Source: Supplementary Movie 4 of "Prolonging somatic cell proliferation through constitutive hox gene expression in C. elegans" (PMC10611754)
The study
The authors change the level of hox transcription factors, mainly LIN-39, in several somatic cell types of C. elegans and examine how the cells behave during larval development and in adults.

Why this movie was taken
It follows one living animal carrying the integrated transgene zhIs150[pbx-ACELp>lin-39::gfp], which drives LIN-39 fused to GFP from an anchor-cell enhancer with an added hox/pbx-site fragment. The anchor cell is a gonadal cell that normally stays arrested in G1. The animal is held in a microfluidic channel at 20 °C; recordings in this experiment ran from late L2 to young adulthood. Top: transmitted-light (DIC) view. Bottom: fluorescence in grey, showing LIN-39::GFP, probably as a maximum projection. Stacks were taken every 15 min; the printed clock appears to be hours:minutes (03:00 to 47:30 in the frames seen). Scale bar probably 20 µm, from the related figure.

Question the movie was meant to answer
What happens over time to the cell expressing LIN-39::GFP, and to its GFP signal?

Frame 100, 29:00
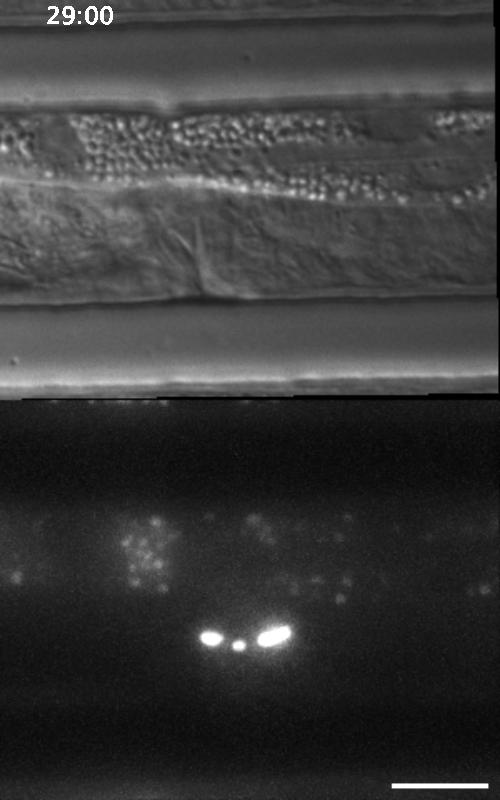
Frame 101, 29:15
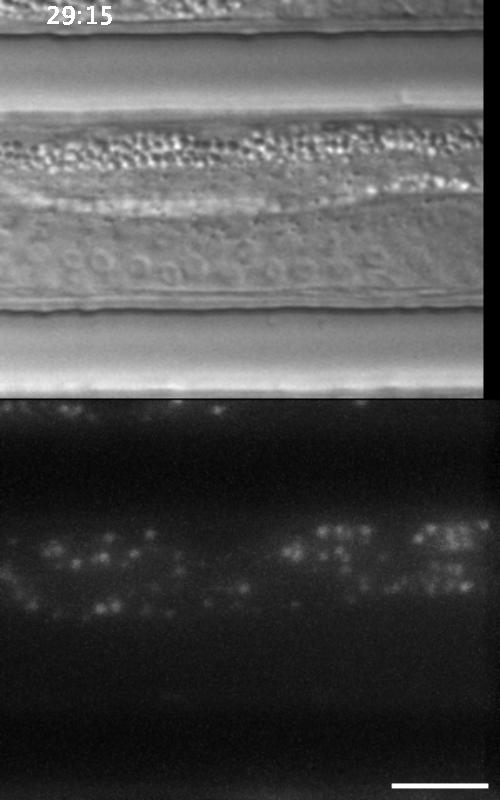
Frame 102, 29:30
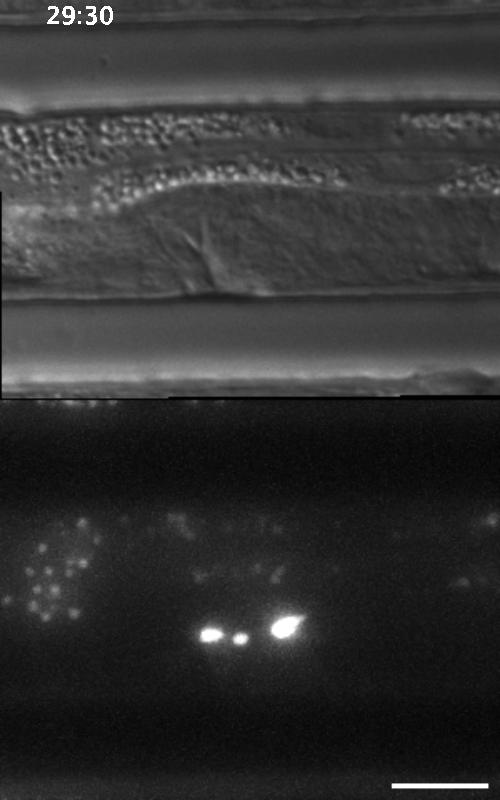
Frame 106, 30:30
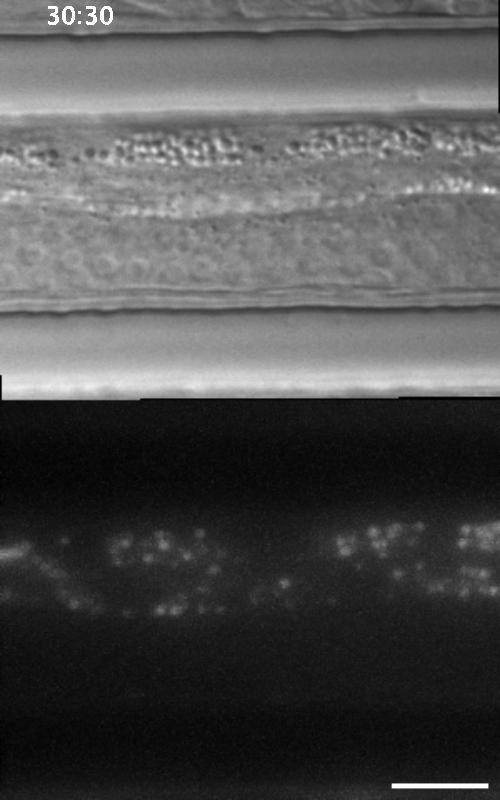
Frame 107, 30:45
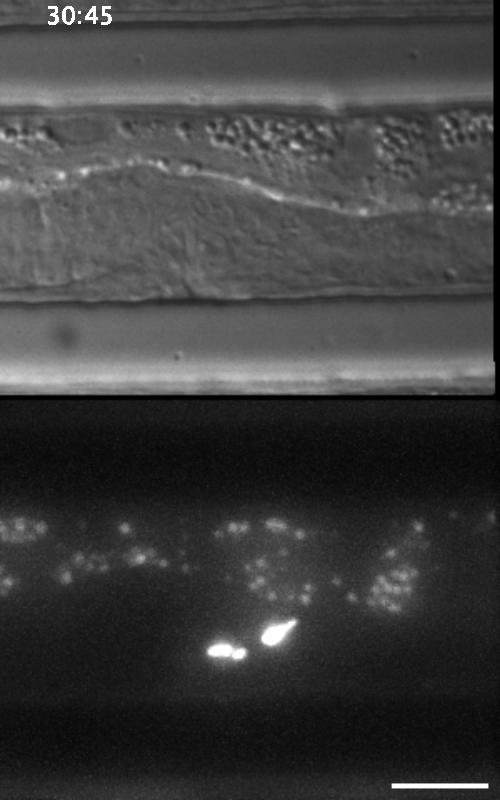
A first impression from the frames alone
Two LIN-39-positive nuclei lose their contents together in a late, apparently synchronous second mitosis. Seen: two compact nuclei are separate through 27:45. At 28:00 (frame 96) the signal is one dimmer cloud between them while gut granules stay sharp. From 28:15 compact bodies re-form. The same dispersal marked the clear first division at 09:45. Known: the anchor cell normally does not cycle, and nuclei in a common cytoplasm often enter mitosis together. Inference: the daughters may be binucleate or fused, so that one cell-cycle state drives both. This would be a second escape from arrest near the adult stage, about 18 h after the first.

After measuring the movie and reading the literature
Anchor cell nuclei re-divide together; shared cytoplasm unproven
In both of the two filmed worms that had several nuclei descended from the normally non-dividing anchor cell, all those nuclei released their contents within the same 15 to 30 minutes and then re-formed as more numerous or irregular nuclei, but whether they sit in one common cytoplasm or in separate neighbouring cells could not be tested.

What cannot be settled comes first. No movie has a membrane, chromatin or spindle marker, so whether these nuclei share one cytoplasm is untested. The one shape test I could run failed to decide: two flattened neighbouring cells would look the same as one cell.

What is seen is solid. The anchor cell normally stays in G1. In this animal, driven to make LIN-39::GFP, it divides once in the larva: its compact nucleus softens into a ball at frame 28, and two nuclei follow at frame 29. About 18 h later the two nuclei, 18 and then 13.5 µm apart, draw together. At 28:00 neither exists; one dim cloud about 11 µm wide lies between their former positions. Within an hour three visible, unequal bodies have formed. Focus loss does not explain it: total signal is about 95% kept (96% in the first division), and gut granules and DIC stay sharp. Totals are approximate because some pixels saturate. The best reading is a second mitosis, and the authors' still marks four nuclei at 29:30.

The event repeats in the only other opened movie with several anchor-cell nuclei, Movie S6. There about four nuclei lose their compact signal together in frames 106-108 and re-form as irregular bodies. So the count is two of two animals, one event each. The published panels show before and after, not the dispersal. Movie S5 has one nucleus for most of the recording and cannot test synchrony.

Do the nuclei share a cytoplasm? Synchrony of several nuclei, their convergence, and the gradual fading of lobes in S6 (saddles 0.62, 0.70, 0.87) argue for it. Because S6 lacks AFF-1, ordinary anchor-cell fusion is unlikely there. Against it, the S6 lobes never fully vanish, the S6 total falls to 0.79, sisters in this worm often divide nearly together, and a related mab-5 larva shows clear membranes between anchor-cell nuclei. I rate shared cytoplasm and closely timed separate cells as about equally likely. Failed cytokinesis and multipolar division are speculation.

The source paper already reports the division. What remains new is its synchrony and the open question of cell versus nucleus. Binucleate sister syncytia are known in lem-3 mutant neurons (PMC13743039), and synchronous mitosis in common cytoplasm is classic. I found no report of either for the anchor cell in the passages searched. A membrane marker imaged every 1-2 min across the L4/adult transition would decide it.

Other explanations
1. Separate sister or neighbour cells entering mitosis in the same window while abutting (about 45%, as likely as shared cytoplasm). For: C. elegans sisters often divide nearly together (established knowledge); flattened abutting cells reproduce the waistless plateau; S6 lobes persist; Fig. S6A shows partitions. Against: about four nuclei act together in S6; nuclei first converge in S4; products are unequal.
2. AC-utse fusion without mitosis, spreading the GFP (about 4%). For: fusion is expected in L4. Against: compact bodies return in 15 min in greater number; a similar event occurs in an aff-1 mutant.
3. Focus, motion or exposure artefact (about 2%). Against: granules and DIC are equally sharp and total is kept.
4. Transient export or degradation of LIN-39::GFP (about 3%). For: S6 total falls to 0.79 during the event. Against: S4 total 0.95; S5 dimming leaves a round nucleus.
5. Nuclear rupture or dying, fragmenting nuclei (about 1%). For: unequal pieces. Against: bodies persist for hours.

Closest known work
Nearest: PMC10611754 (the source; opened by passages and figures). Same: LIN-39-driven AC division, 2 to 4 nuclei in this very animal. Left as new: that all AC nuclei break down in the same 15-30 min in 2 of 2 animals with several nuclei, and the untested possibility of common cytoplasm.
PMC13743039 (opened by passages): lem-3 mutants form binucleate C. elegans syncytia with thorough cytoplasmic mixing through unresolved bridges. Same: incomplete separation of sisters. Different: neurons, and the passages read describe no later synchronous division.
PMC7117773 (opened by passages): egl-43 loss makes multiple proliferating ACs; no multinucleate or synchronous mitosis found in the passages.
PMC9751802 (opened by passages): AC proliferation on EGL-43 depletion; none found.
PMC10691804 (opened by passages): VU-cell nuclear-envelope breakdown dissolves NHR-67 puncta; no multinucleate AC found.
Synchronous mitosis in common cytoplasm is classic cell biology (established knowledge, not opened).

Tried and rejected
Focus/motion artefact: tested and rejected. Single-cloud shape as proof of one cytoplasm: first toy seemed to favour it, but the extended model shows that two flattened abutting cells look the same, so I withdraw it as a discriminating test. Complete mixing in S6: not supported, lobes persist. Movie S5 L3 dimming as a repeat: rejected, nucleus stays round; its late split is too dim to judge. The dip detector also flagged misplaced or granule-contaminated frames, which were not used. DNA partition among products cannot be measured (saturation, no chromatin marker).

